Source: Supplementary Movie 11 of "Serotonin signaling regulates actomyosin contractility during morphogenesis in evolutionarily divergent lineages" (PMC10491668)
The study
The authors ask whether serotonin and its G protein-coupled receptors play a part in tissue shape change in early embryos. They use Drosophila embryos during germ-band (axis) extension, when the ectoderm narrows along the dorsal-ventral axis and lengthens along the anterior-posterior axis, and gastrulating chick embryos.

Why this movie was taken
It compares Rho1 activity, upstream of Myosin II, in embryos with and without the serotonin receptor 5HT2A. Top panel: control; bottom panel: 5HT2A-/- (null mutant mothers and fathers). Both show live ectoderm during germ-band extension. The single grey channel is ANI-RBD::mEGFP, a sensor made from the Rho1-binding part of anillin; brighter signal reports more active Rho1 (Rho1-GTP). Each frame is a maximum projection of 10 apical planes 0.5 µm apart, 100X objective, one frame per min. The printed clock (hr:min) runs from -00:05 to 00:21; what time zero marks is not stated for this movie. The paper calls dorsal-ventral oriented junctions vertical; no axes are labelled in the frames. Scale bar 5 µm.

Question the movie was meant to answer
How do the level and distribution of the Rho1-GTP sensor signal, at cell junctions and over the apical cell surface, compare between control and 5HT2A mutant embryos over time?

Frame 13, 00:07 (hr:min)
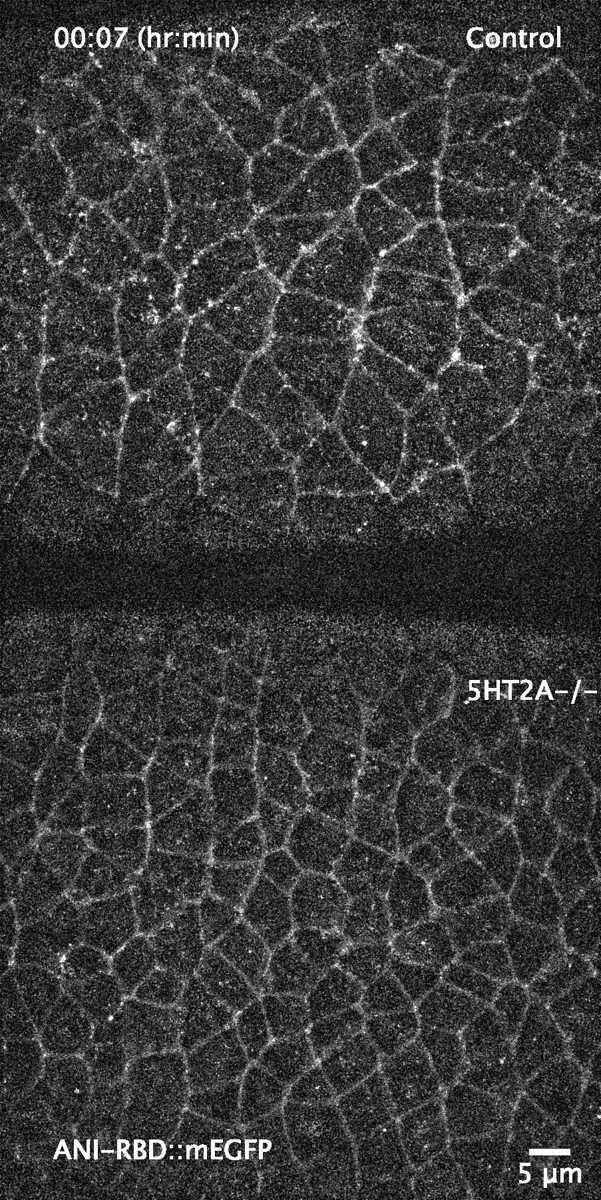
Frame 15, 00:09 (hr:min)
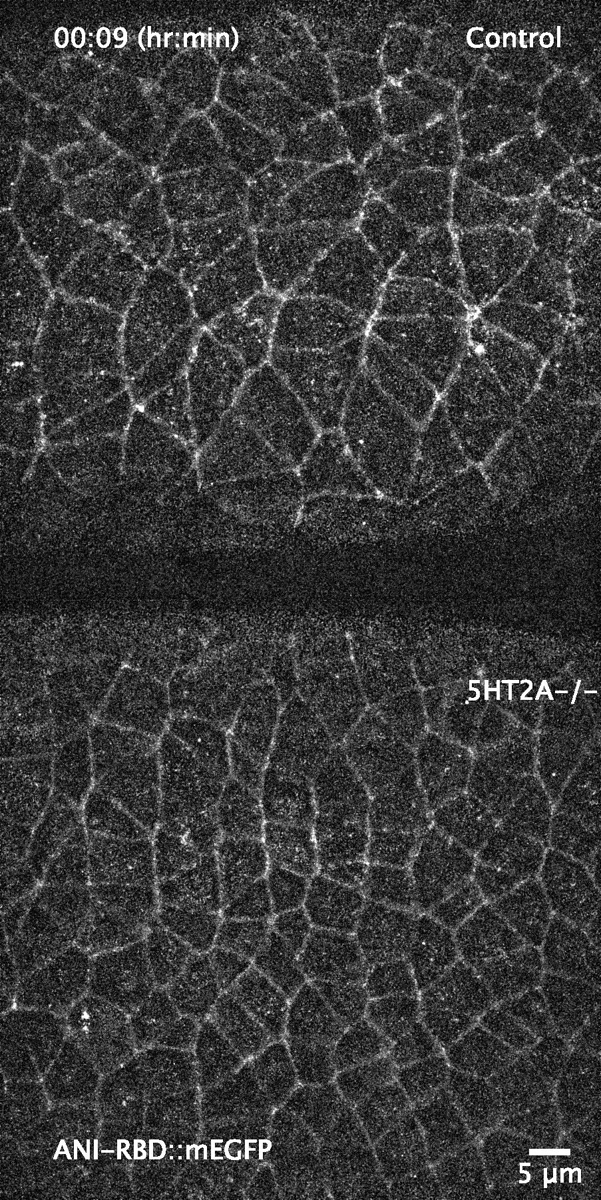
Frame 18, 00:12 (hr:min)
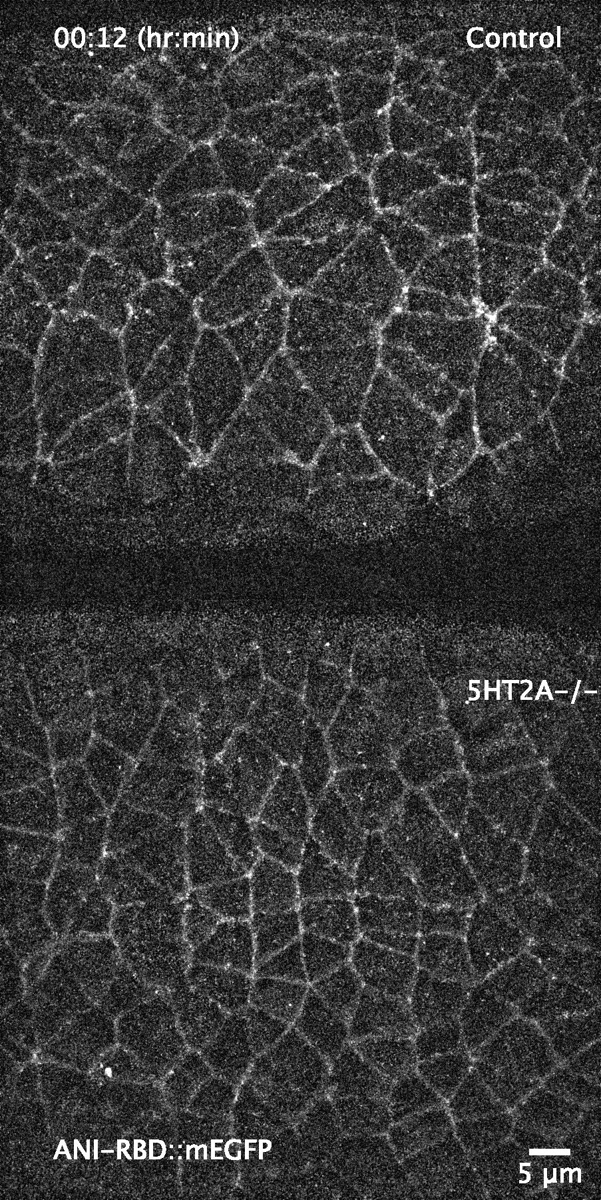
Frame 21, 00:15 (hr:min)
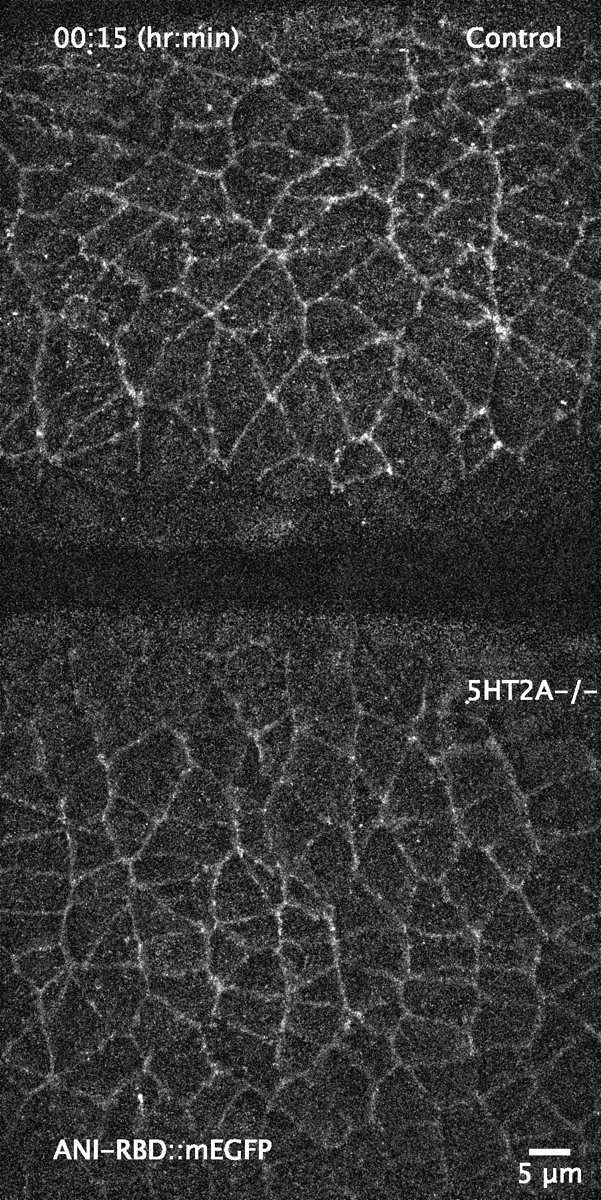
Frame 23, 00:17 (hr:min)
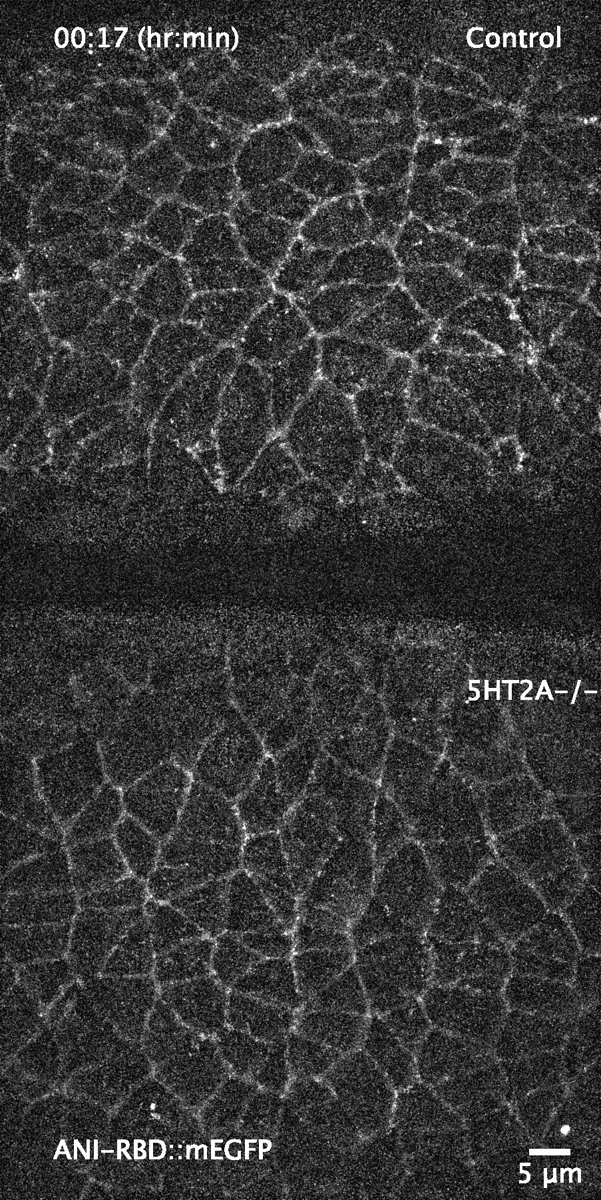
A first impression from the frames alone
Active Rho1 returns repeatedly to one collapsed-contact vertex until the rosette appears to resolve. Seen: after the contact draws into a vertex (00:07), dense sensor patches come and go at this site at 00:09-00:10, 00:12, 00:14 and 00:18, with thinner signal between. The strongest signal is largely gone at 00:19, when the wedge-shaped cell stands away from the cable. Known: Rho1/Myosin II shortens vertical junctions, and medial pulses last a minute or two. Inference: the multicellular vertex may act as a local re-trigger (tension-sensitive RhoGEF, or concentrated receptor or adhesion) that fires until exchange is finished. The background describes signal level and polarity, not memory at a single vertex. No equally recurrent vertex was noticed in the mutant.

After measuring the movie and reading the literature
Active Rho lingers where many cells meet
In one control fly embryo, one point where several cells meet was the brightest spot of active Rho1 in 10 of 11 one-minute frames, with one clear dip before it faded; it looks steadily bright rather than repeatedly re-fired, and why it is so bright is untested.

Tests first. The re-trigger idea needs several rosettes, a membrane marker, 5-10 s frames and cuts to neighbouring junctions. None can be run here: the Rho1 movies have one-minute frames and no membrane channel. Movie 2 has 15 s frames and E-cadherin, but follows myosin and gave only two control tracks of order five or more. What follows rests on one vertex in one embryo.

During germ-band extension cells trade neighbours by collapsing vertical contacts into shared vertices. The first reader saw one such vertex light up repeatedly with the Rho1-GTP sensor. The vertex is real: it is the brightest spot of the control panel in 10 of 11 frames from 00:08 to 00:18, and its nine-frame run is the longest of 304 control and 78 mutant chains. Signal is lost at 00:19.

The repetition is mostly not there. From 00:08 to 00:15 the signal varies by about 8%; 00:11 is a 12% dip and 00:13 is a bright frame, not a gap. One clear interruption remains, at 00:16. Its recovery is larger than usual for other spots, which speaks against dismissing it as ordinary noise. By then the wedge-shaped cell already stands off the cable, and the vertex brightens once more afterwards, so firing does not end with that separation.

Why it is bright is open. Surrounding edge signal projected inward predicts the disk within about 20% in frames 14-21, and in Movie 2 myosin rises in step with E-cadherin at vertices of order three to six. But the prediction shifts with background. The vertex lies above most control spots however it is compared at low background, and none of 483 other control spots with six or more counted spokes reaches its median brightness. The spoke count itself is unreliable. So edge convergence may not suffice, and extra local Rho1 activity, without memory, is possible (about 35%).

Genotype: the mutant shows no comparable spot, but its sensor is dimmer throughout, as the paper reports, so nothing follows about 5HT2A. Movie 12 has one persistent vertex, in the 5HT2A++ panel.

The paper masks vertices out of junction measurements and Fig. 4 has no vertex course. Cyclic myosin and E-cadherin at germ-band vertices are already published (PMC6037471). What is left as new is a single Rho1-GTP series at a rosette. I rate a steadily bright vertex without memory at about 80%, and the memory reading at about 5%.

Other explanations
(1) Sustained extra Rho1 activity at the vertex, about 35% (included in the 80%). For: checks residuals; published tension-dependent myosin at tricellular junctions. Against: n = 1, no membrane marker; Movie 2 shows no clear myosin excess per Ecad at high-order vertices.
(2) Local re-trigger with memory until exchange finishes, about 5%. For: one dip and recovery, the recovery larger than usual. Against: only one clear interruption; wrong gap at 00:13; wedge already detached before the last brightening; order-4+ vertices in Movie 2 controls burst no more often (0.17 against 0.20 per min). Sampling at 1 min cannot resolve cycles near 2 min, so it is not excluded.
(3) Pulses or puncta moving into the vertex, about 10%. For: adjacent clusters such as (475,349) in frame 15. Against: the signal stays at the vertex in most frames.
(4) Focus, bleaching or display, about 5%. Against: slow panel decline, few saturated pixels, no panel-wide dip at 00:16. Local height change within the projection is untested.

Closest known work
Nearest: PMC6037471, passages opened. MyoII and E-cadherin at germ-band vertices accumulate and disperse in cycles tied to cell area, with peak enrichment at length stabilisation. Same tissue and stage. Left as new here: only one vertex followed with a Rho1-GTP sensor, at higher order.
PMC4775222, passages opened: multicellular vertices resolve in pulses (period 126 s) linked to contraction of surrounding cells; no Rho1 series in the passages read.
PMC11888364 preprint, passages opened: Fimbrin at tricellular junctions under tension amplifies myosin there; no Rho1 series at a rosette in the passages read.
PMC11500814, passages opened: vertex model in which tension remodelling and mechanical memory stabilise high-order vertices; theory.
PMC6894751: abstract only.
No Rho1-GTP time course at a rosette was found in 9 searches of open papers.

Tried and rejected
Watershed on the Rho1 channel over-segmented, replaced by disk, ring and spoke measures. Brightness linking mislinked, so positions were hand-placed with recentring. Additive overlap test rerun with three backgrounds: the earlier near-1 agreement is background-dependent, and the spoke count is not valid as a cell count (a check crashed). My earlier statement that the mutant has no equally crowded vertex is withdrawn: it was not measured; the mutant has 300 spots with 6+ counted spokes, none reaching this brightness, but its sensor signal is dimmer. Movie 2: mutant tracks of order 5+ had a higher median MyoII/Ecad (0.58, n = 4, against 0.49) though pooled detections did not (0.49). Global focus, saturation and bleaching rejected as cause of the dip.

